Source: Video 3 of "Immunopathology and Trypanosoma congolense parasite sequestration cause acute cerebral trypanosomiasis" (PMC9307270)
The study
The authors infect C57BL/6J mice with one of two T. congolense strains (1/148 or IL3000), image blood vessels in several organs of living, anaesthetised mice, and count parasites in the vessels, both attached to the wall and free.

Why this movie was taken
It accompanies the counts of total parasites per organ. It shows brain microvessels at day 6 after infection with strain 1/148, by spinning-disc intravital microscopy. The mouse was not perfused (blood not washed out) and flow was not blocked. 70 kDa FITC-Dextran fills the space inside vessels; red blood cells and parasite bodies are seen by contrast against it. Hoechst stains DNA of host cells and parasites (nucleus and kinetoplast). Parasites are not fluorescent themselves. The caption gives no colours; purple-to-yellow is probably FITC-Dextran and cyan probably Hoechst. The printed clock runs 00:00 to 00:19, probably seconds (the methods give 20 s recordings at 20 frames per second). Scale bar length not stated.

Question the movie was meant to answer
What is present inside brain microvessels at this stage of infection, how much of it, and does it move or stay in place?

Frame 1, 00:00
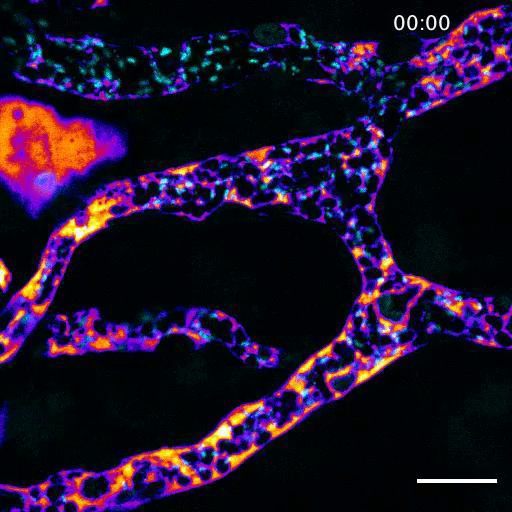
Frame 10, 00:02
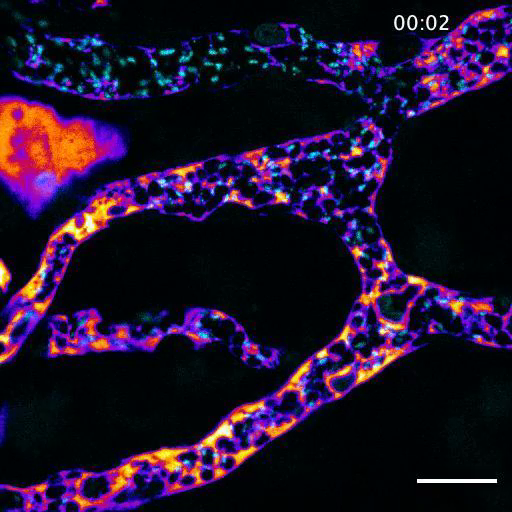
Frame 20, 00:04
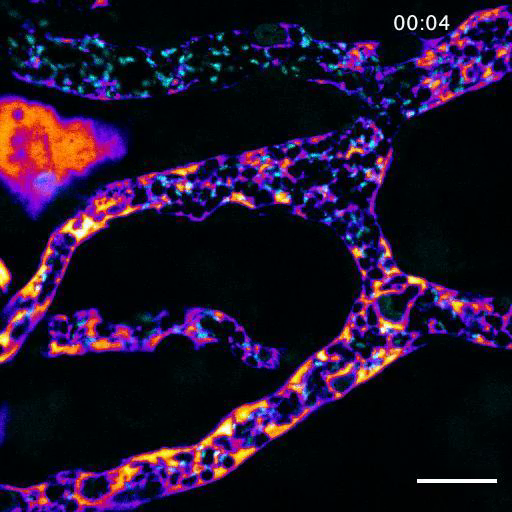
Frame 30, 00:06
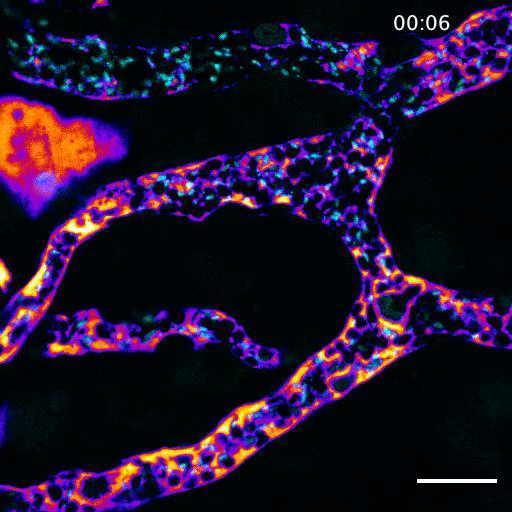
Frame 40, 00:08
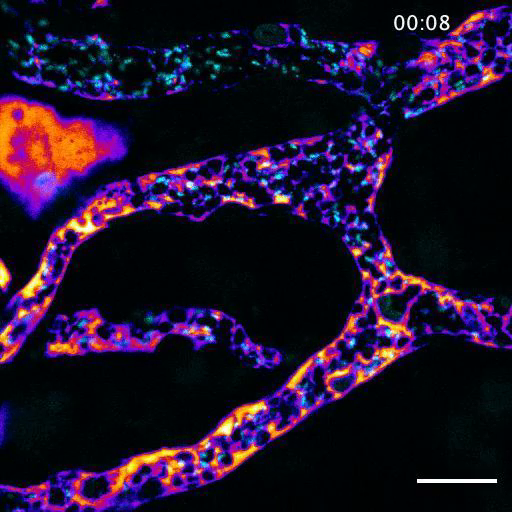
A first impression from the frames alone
Stirring may rise and then fall with parasite density, as in a jammed active suspension. Frames show: cells in the spot-poor curved arm mostly keep their order, the connecting branch and wide middle vessel reshuffle strongly, and the densest uppermost vessel keeps recognisable bunches. Established: thermal motion is too weak to move red cells this far in a second, and trypanosomes beat continuously. Inference: parasites may drive mixing at intermediate density but become jammed or anchored when packed. Parasites could then keep plasma mixed in blood that has stopped. The comparison is by eye and confounded by vessel width and plasma content.

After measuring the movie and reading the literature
Blood stirring does not track parasite crowding
In one movie of nearly stopped, trypanosome-filled brain vessels, some vessels shuffle their cells more than others and one parasite-rich vessel is unusually quiet, but shuffling does not rise and fall with local parasite number, and an equally crowded vessel shuffles the most.

First, what cannot be tested: no movie shows stalled uninfected blood or immobilised parasites, and this file has 20 images one second apart. The cause of the stirring therefore stays open. None of the five other movies opened can serve as a replicate.

The first reader's ranking of vessels largely stands. Red cells step 0.51 px per second in the sparse curved arm, 0.77 in the middle vessel, 1.08 in the connecting branch and 0.28 in the uppermost vessel (961 observations). Arm is below middle, and upper is below both middle and branch, with block intervals that exclude zero. The upper vessel rests on only 29 observations in five patches, but its parasite spots agree: at matched brightness they step 0.26 px less than in the middle vessel (0.17-0.50). They do not differ clearly from the sparse island vessel.

The explanation by density does not stand. Per measurable area the branch and the upper vessel hold the same spot density (2.5 and 2.4 per 1000 pixels), tied over four of five thresholds; only the brightest-spot count puts the upper vessel first. These two equally crowded vessels are the most and the least mobile of eight. The lower, right and island vessels are nearly as sparse as the arm yet about as mobile as the middle. Within the upper vessel, steps do not fall with crowding (rho +0.14, 700 spot links).

Across 80 tiles, a middle-density excess was absent (p=0.60), while an injected 25% excess was detected; a smaller one, up to about 23% by the bootstrap interval, is not excluded. Only 5 of the 80 tiles come from the upper vessel, so this test says little about it. Without the upper vessel, stirring rises weakly with density (rho 0.25, p=0.032), and change around a red cell rises weakly with nearby spots (partial rho 0.13, interval 0.02-0.23). Red-cell steps themselves do not (rho 0.01). Red cells without a nearby spot moved less on average, but the block interval includes zero.

So vessels differ, one parasite-rich vessel is quiet, and local crowding does not account for it. Attachment, focal plane, plasma content or residual flow may; this is inference.

The source paper uses the movie for parasite load and analyses no stirring in the text passages and figures examined. That T. brucei pushes red cells is published (PMC3499580), T. congolense is a weak, mostly tumbling swimmer (PMC4752354), and packed T. brucei stay motile on gels (PMC7987620). The jamming claim should be dropped unless original 20 frames per second data from infected and uninfected stalled vessels show otherwise.

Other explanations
1. True rise and fall by jamming or anchoring. For: sparse arm quiet, middle and branch mobile, parasite-rich upper vessel quiet in both red cells and spots; upper densest by brightest spots. Against: branch as dense at four of five thresholds yet most mobile; lower, right and island sparse yet mobile; step does not fall with crowding within the upper vessel (+0.14) . About 10%.
2. Anchoring in the upper vessel unrelated to density (wall-attached parasites, focal plane nearer the wall). For: smaller spot steps at matched brightness. Against: attachment cannot be scored at 1 frame per second; island is similar. Possible, about 35% as the reason for that one vessel; it fits inside the best explanation.
3. Noise or display. For: dextran decorrelation falls with contrast (rho -0.35) and spot-channel decorrelation with density (rho -0.46), the latter vanishing after noise cancelling. Against: shuffling is clear against the static control and the ranking also appears in tracked red cells. About 10% as the main cause of the ranking.
4. Heartbeat or breathing. Against: little drift, mean pairwise r between vessels 0.00; but upper correlates with topright and arm at 0.42-0.45 (19 intervals) and aliasing is possible. About 5%.

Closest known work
Nearest: PMC3499580 (opened, passages): T. brucei displaces red cells and beads in mouse blood and in 40 um channels; same pushing of red cells, but in vitro, another species, no density series.
PMC4752354 (opened, passages): T. congolense is a weak swimmer, 78-92% tumbling in blood; agrees with short local steps; no stirring measured.
PMC6759355 (opened, passages): T. carassii swims or tumbles in live zebrafish when flow is interrupted; no density dependence.
PMC7987620 (opened, passages): tightly packed T. brucei on gels stay motile; speaks against jamming by packing, but no blood.
PMC11865532 (opened, passages): T. congolense binding in 3D microvessels under flow; no mixing.
PMC10723115, PMC11509676 (search abstracts only): tracers in swimmer suspensions.
Left as new: only a per-vessel measurement of shuffling in stopped infected brain blood, cause untested.

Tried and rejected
My first draft said the by-eye fall in the upper vessel was only an effect of dark plasma; tracked red cells and brightness-matched spots show it is really quieter, so this was withdrawn. Raw Hoechst decorrelation falling with density: gone after noise cancelling. First spot count gave the arm a high density from unmixing rings in bright plasma; replaced by a stricter threshold and dextran cut-off. Quadratic AIC: failed to pick an injected doubling; replaced by tercile permutation, which treats tiles as independent and contains few upper tiles. Red cells with no nearby spot moving less (p=0.018): not upheld by block bootstrap. Video 6 as parasite-poor control: body drifts, still segment is 3 tiles. Video 1: r 0.86 raw but few red cells.

